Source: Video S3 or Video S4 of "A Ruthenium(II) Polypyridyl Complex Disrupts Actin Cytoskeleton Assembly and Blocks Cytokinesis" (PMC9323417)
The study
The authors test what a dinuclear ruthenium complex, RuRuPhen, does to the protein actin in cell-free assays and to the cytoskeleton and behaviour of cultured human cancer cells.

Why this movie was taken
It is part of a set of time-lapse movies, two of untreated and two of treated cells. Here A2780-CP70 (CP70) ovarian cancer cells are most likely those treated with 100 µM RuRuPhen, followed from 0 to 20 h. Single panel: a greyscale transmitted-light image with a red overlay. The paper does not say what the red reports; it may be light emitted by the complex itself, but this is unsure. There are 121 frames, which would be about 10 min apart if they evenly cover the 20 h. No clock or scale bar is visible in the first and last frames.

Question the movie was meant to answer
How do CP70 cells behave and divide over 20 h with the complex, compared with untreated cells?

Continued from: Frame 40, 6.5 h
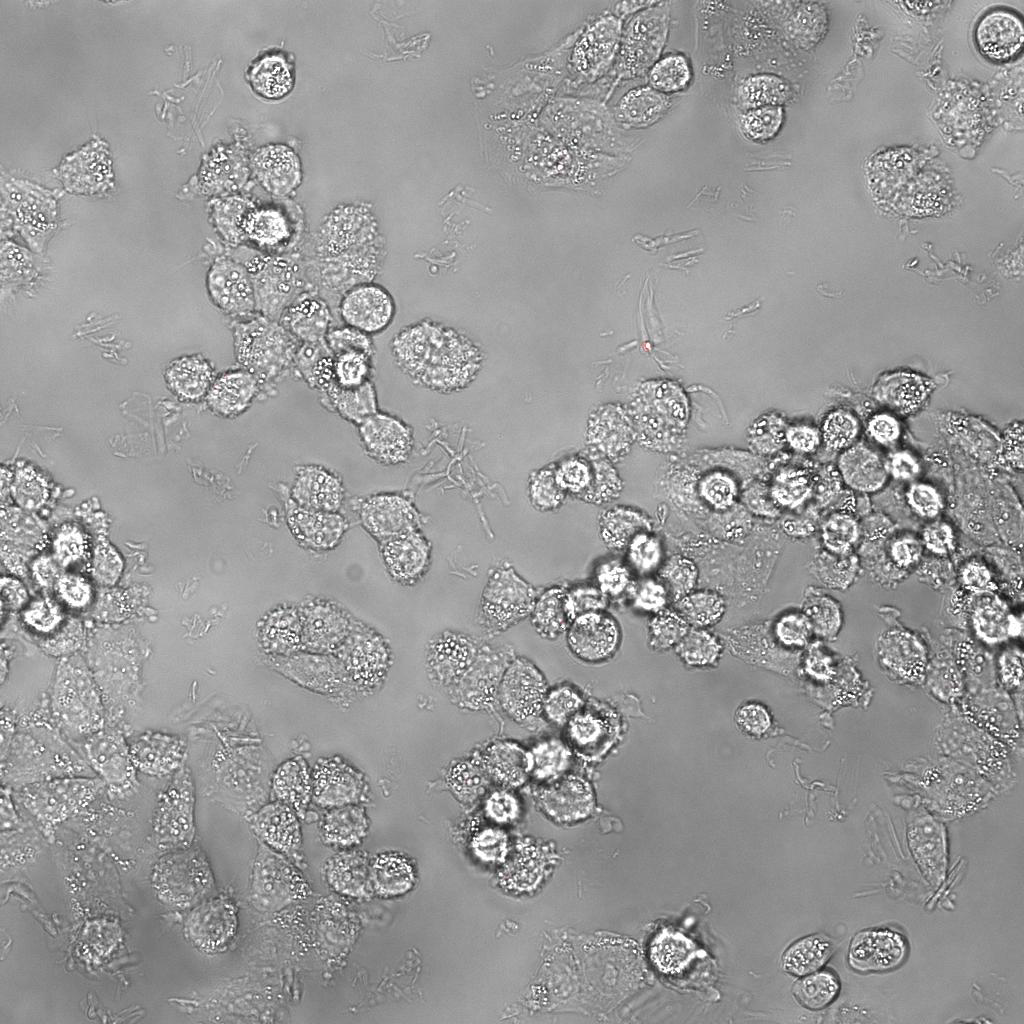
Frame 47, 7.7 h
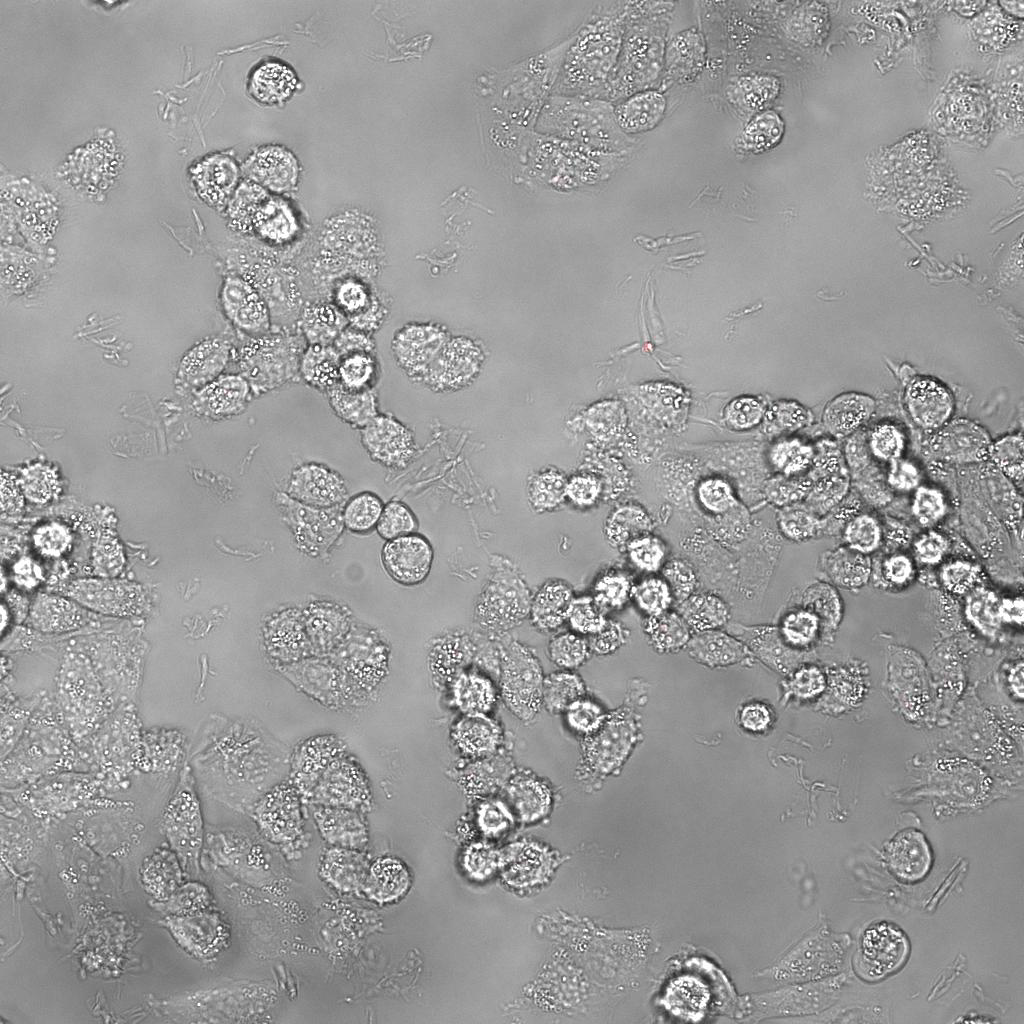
The CP70 cells keep cycling, and one touching pair, probably sisters, enters mitosis nearly together. In the pair left of the central cluster, both cells are still granular and attached at 7.0 h and round by 7.3 h. By 7.7 h the upper one has split while the lower is still a smooth sphere. A shared birth time would explain this, and it fits the loose synchrony seen in the upper island. Cleavage remains prompt elsewhere: a lower-left cell is a sphere by 6.7 h and two cells by 7.0 h, and the large spheres of the upper-left, central and right-hand clusters divide by 6.8 h.

Adhesion is still being dismantled and rebuilt. The spindle-shaped cell at lower right rounds up by 7.5 h, probably for mitosis, while two small rounded cells near it appear to have spread into flat ones.

Two isolated cells stay round despite open substrate, so crowding cannot explain every rounded cell; weak adhesion or poor health remains possible. The overlay signal is unchanged apart from isolated specks on cells.

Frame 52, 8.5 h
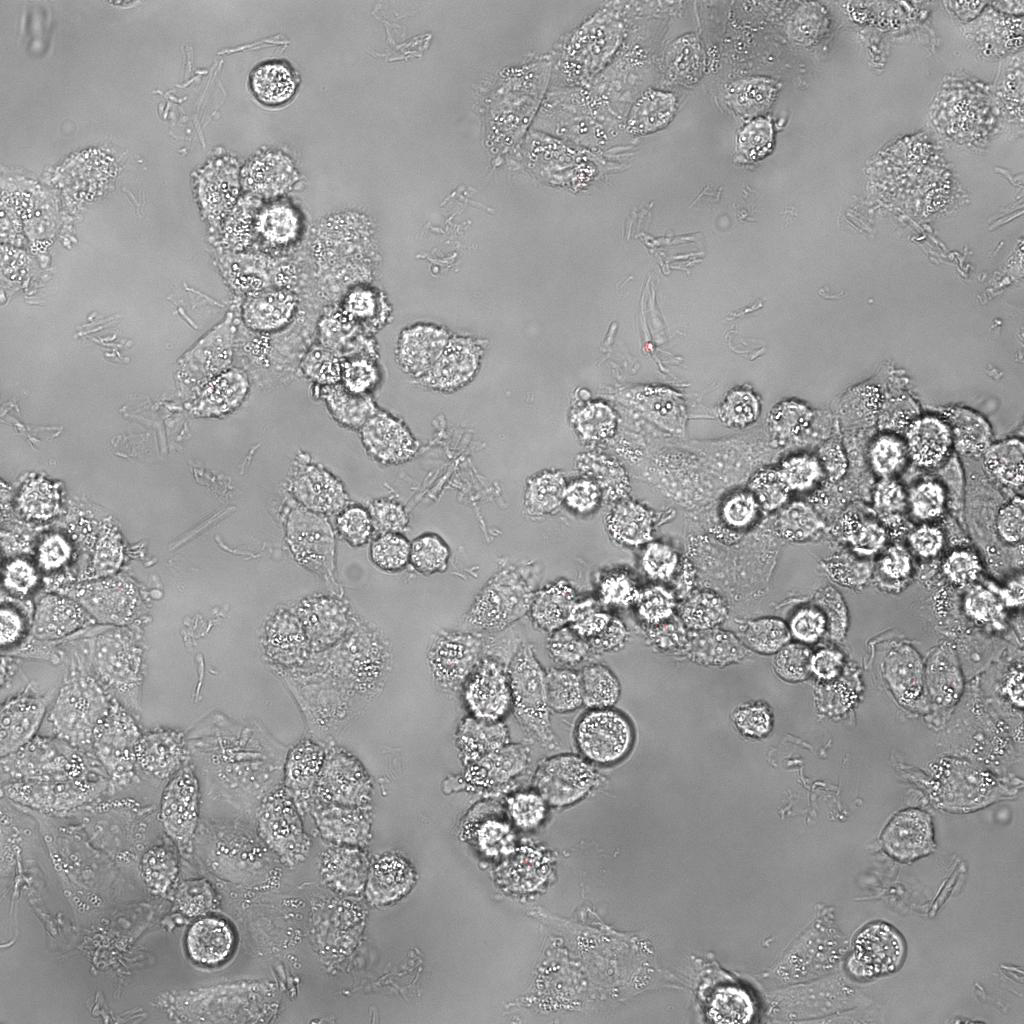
The CP70 cells still round up and cleave, now about 8 h into the presumed treatment, so spindle and contractile ring remain competent. In the pair left of the central cluster, the lagging cell shows a straight band at 8.2 h, either a metaphase plate or an early furrow, and is two cells by 8.3 h. Having been round for about an hour, it was slow rather than arrested. All four small cells there are knobbly by 8.5 h, fitting post-cleavage blebbing. Right of the central cluster, an attached elongated cell is a sphere by 8.2 h and a smooth daughter pair by 8.3 h.

More cells are probably entering mitosis. One at the central cluster's lower edge gives up its adhesions by 8.2 h and stays an undivided sphere; another rounds in the lower left.

The two rounded cells at lower right have not divided: one has turned granular and angular, the other bulges. My mitotic reading there was therefore too confident. The overlay signal still gives no evidence of growing uptake.

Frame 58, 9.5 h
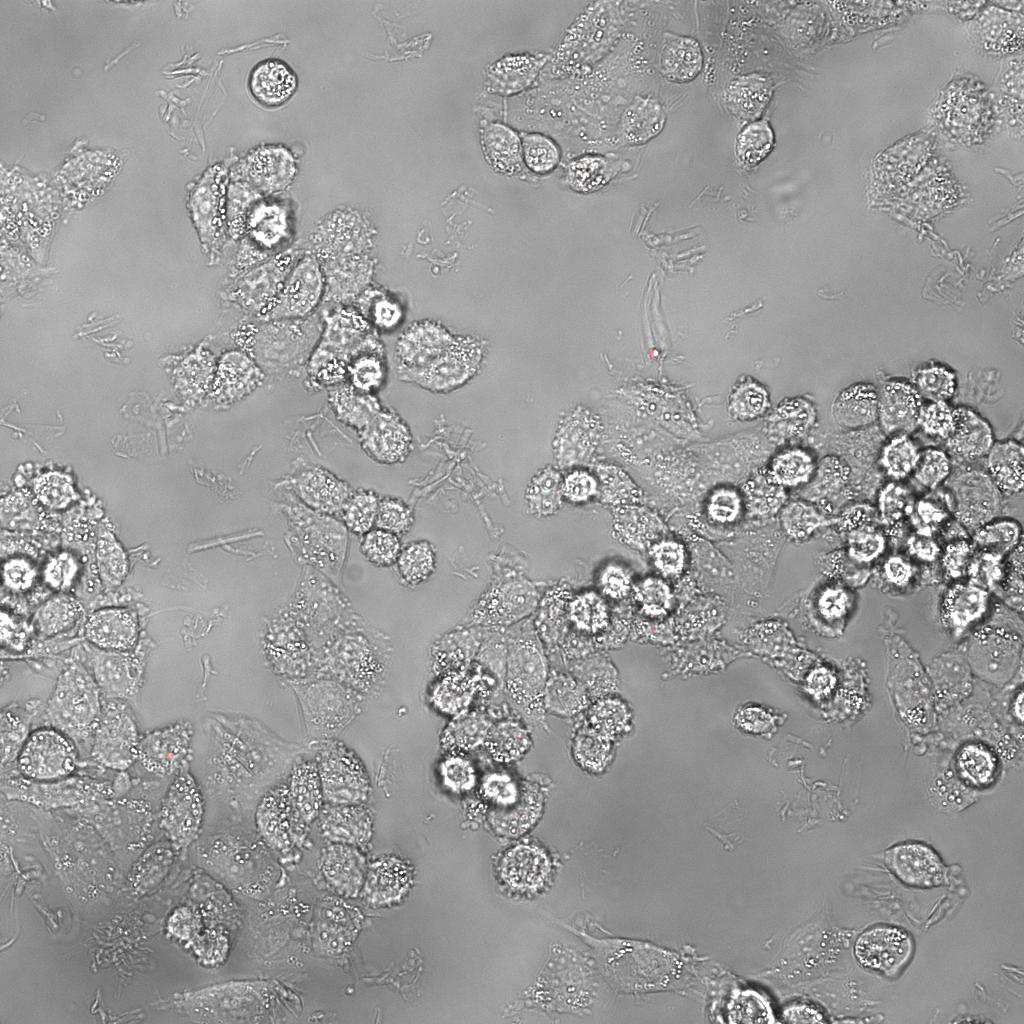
CP70 cells in the upper island again divide in close succession about 9 h into presumed treatment, so well-attached cells still round up and cleave promptly. The left-edge cell is a large smooth sphere by 8.8 h and appears as two by 9.0 h. Its lower neighbour has rounded by then and splits by 9.3 h. A fine strand still links the first daughters, either an intercellular bridge awaiting abscission or a retraction fibre.

The central and lower-left spheres divide by 8.7–8.8 h, so neither was arrested, and right-cluster cells keep cleaving. At lower right, a spread cell rounds by 9.0 h and by 9.5 h has probably left one perched daughter beside a flatter one. Another attached cell at far lower left has just rounded.

Respreading remains uneven: the quartet left of the central cluster is still knobbly. One of the isolated round cells now elongates with short projections, so it is not irreversibly detached; the upper one stays round. The overlay signal gives no new evidence of uptake.

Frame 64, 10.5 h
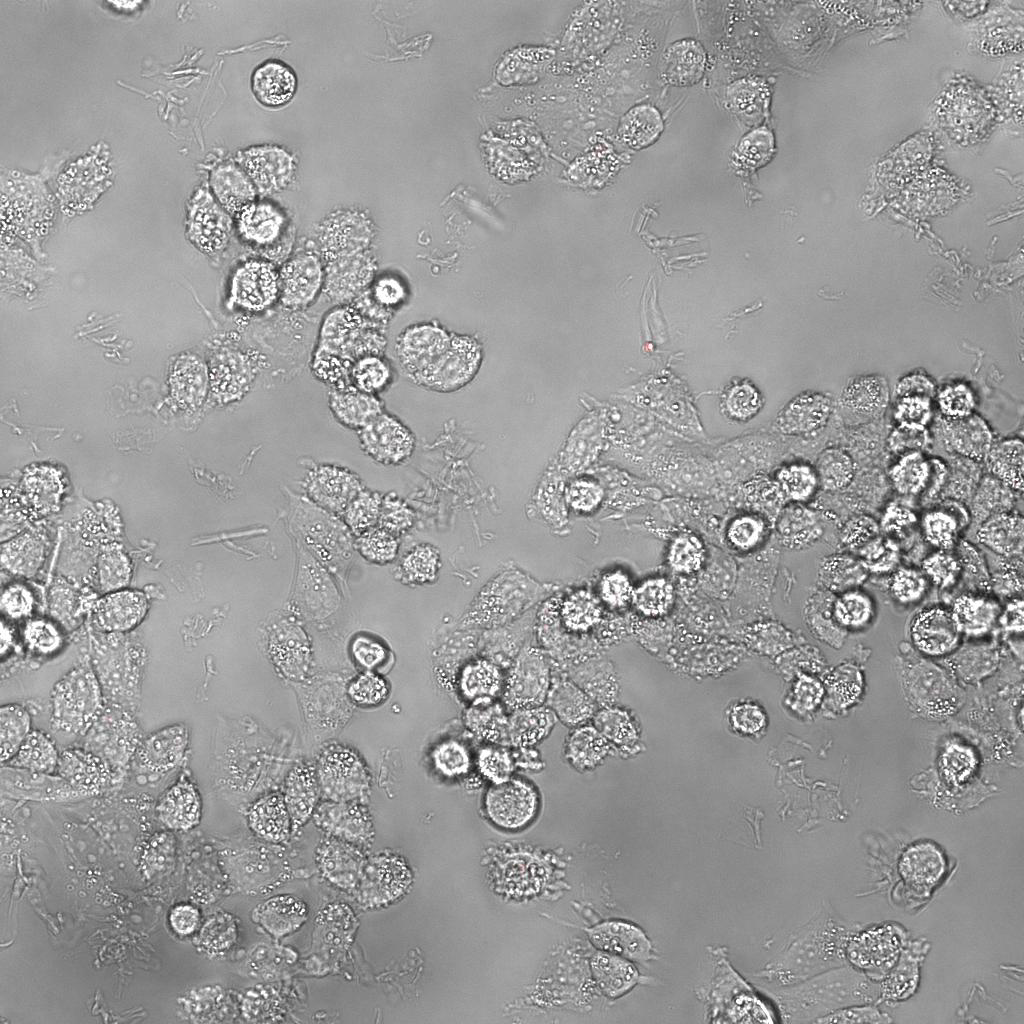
CP70 cells still move from spread to divided within about half an hour, 10 h into the presumed treatment, so spindle and contractile ring remain competent. The bipolar cell at lower centre pulls in its long processes, is a smooth sphere by 10.2 h and two daughters by 10.5 h, with fibres still marking its old attachments. Left of the central cluster, a granular cell rounds by 10.0 h and splits by 10.5 h; its bright, bulging daughters suggest a freshly relaxing cortex. The lower-left sphere cleaves by 9.7 h. New large spheres below the central and right-hand clusters are probably entering mitosis.

In the upper island, the fine strand between the recent daughters is gone, through abscission or retraction, and the cells are turning granular. A large round cell below the central cluster flattens behind a fringe of small protrusions, so actin-driven spreading persists. The isolated cell right of that cluster has rounded again, so its elongation was not the start of stable respreading. The overlay signal remains sparse.

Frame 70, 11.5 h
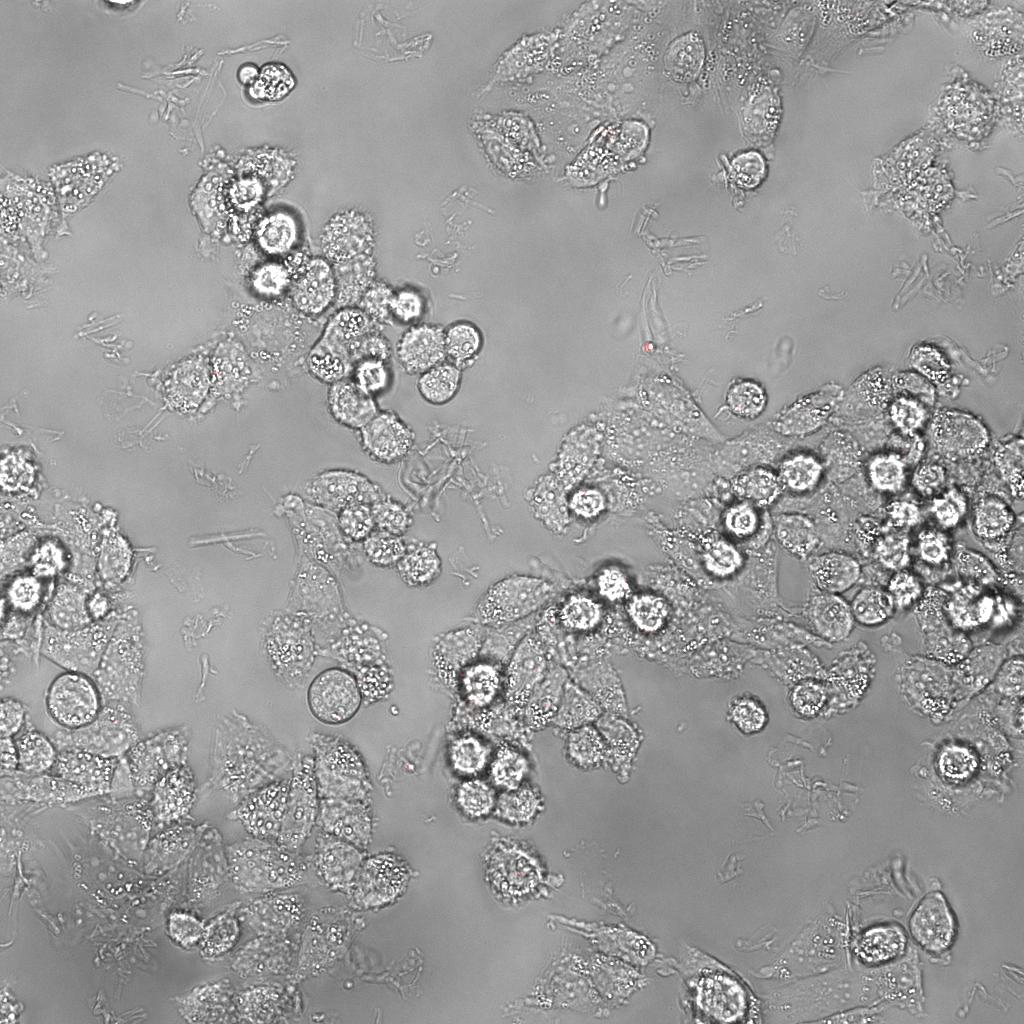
CP70 cells still align and separate their chromosomes about 11 h into the presumed treatment, so spindle and contractile ring remain competent. The right member of the pair beside the upper-left cluster is a sphere with a straight central band at 11.2–11.3 h, probably a metaphase plate, and two daughters by 11.5 h. The sphere at the right-hand cluster divides by 10.8 h and the one below the central cluster by 11.0 h. Two other attached cells, in the lower-left group and left of the central cluster, become large spheres by 11.2 h and remain undivided.

Spreading is still uneven. The bipolar cell's daughters flatten within the hour, but the fringed cell below the central cluster has become compact again, so its flattening did not lead to stable adhesion.

The long-isolated upper-left round cell abruptly becomes several unequal lobes between 11.3 and 11.5 h. This is probably apoptotic blebbing, although abnormal division is possible. The overlay signal remains sparse.

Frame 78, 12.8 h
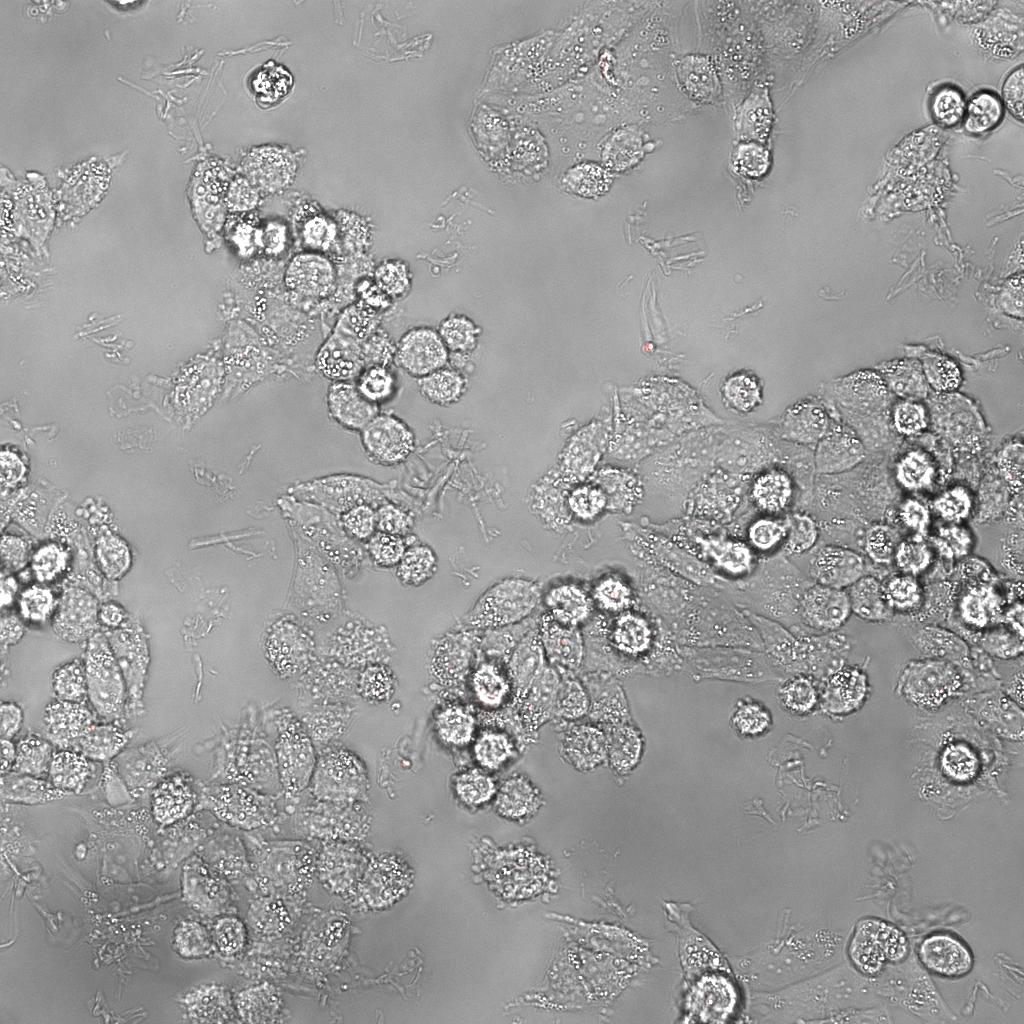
CP70 cells keep completing mitosis almost 13 h into the presumed treatment, so spindle and contractile ring remain competent. The two spheres undivided at 11.5 h, left of the central cluster and in the lower-left group, have both given way to smaller cells, the first by 11.7 h. In the upper-left cluster another sphere divides by 12.0 h. At upper right, a granular attached cell is a tense sphere at 12.7 h and two daughters by 12.8 h. The recent daughters beside the upper-left cluster are now knobbly, as expected after cleavage.

Flat cells close a small gap in the sheet right of the central cluster, and a perched cell there begins spreading irregularly, so protrusion still works. The fringed cell has widened again, suggesting repeated protrusion without stable adhesion. The lobed isolated cell is compact and coarsely granular, which favours a blebbing, probably dying cell over division.

In the upper island, an overlay-bright fragment moves progressively across the cells, probably riding on their surface or internalised; it does not show general uptake.

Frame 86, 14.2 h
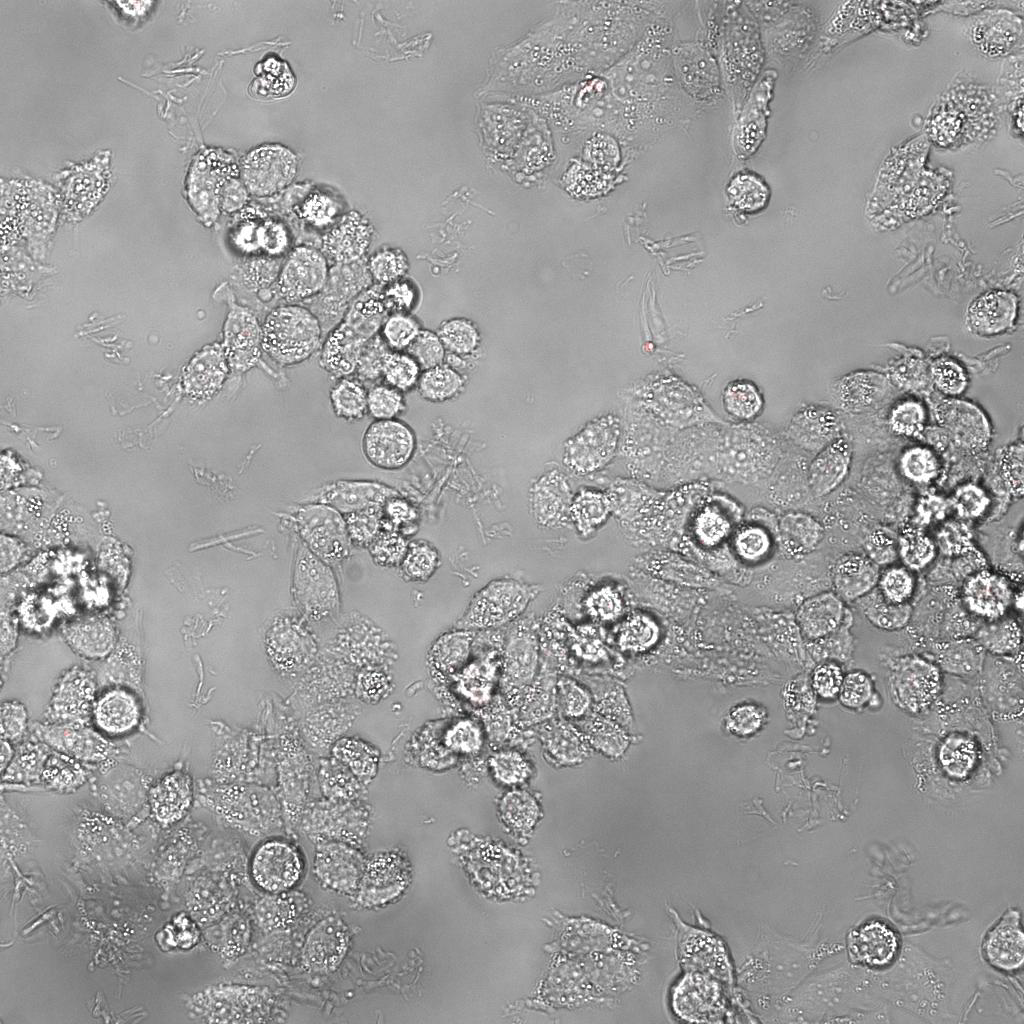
CP70 cells still round up and divide 14 h into the presumed treatment. Right of the central cluster, below the sheet, a granular cell tightens into a smooth sphere by about 13.5 h and is two knobbly daughters by 14.2 h, so cleavage remains prompt. A lower-left cell rounds by 13.3 h and has given a granular pair within about half an hour, and the lower edge of the upper-left cluster gains smaller, probably newly divided cells. New smooth spheres in the lower-left groups remain undivided.

The upper-right daughters have flattened into granular, touching cells, so post-mitotic spreading still works. The perched cell on the right-hand sheet instead became compact by 13.3 h; my earlier reading of the start of spreading did not hold.

Damage is also visible: a lower-left cell becomes a bright cluster of coarse lobes by 14.0 h, probably apoptotic blebbing, and the isolated lobed cell has not recovered. The cause cannot be assigned without controls. The overlay-bright fragment keeps moving across the upper island, without general cellular signal.

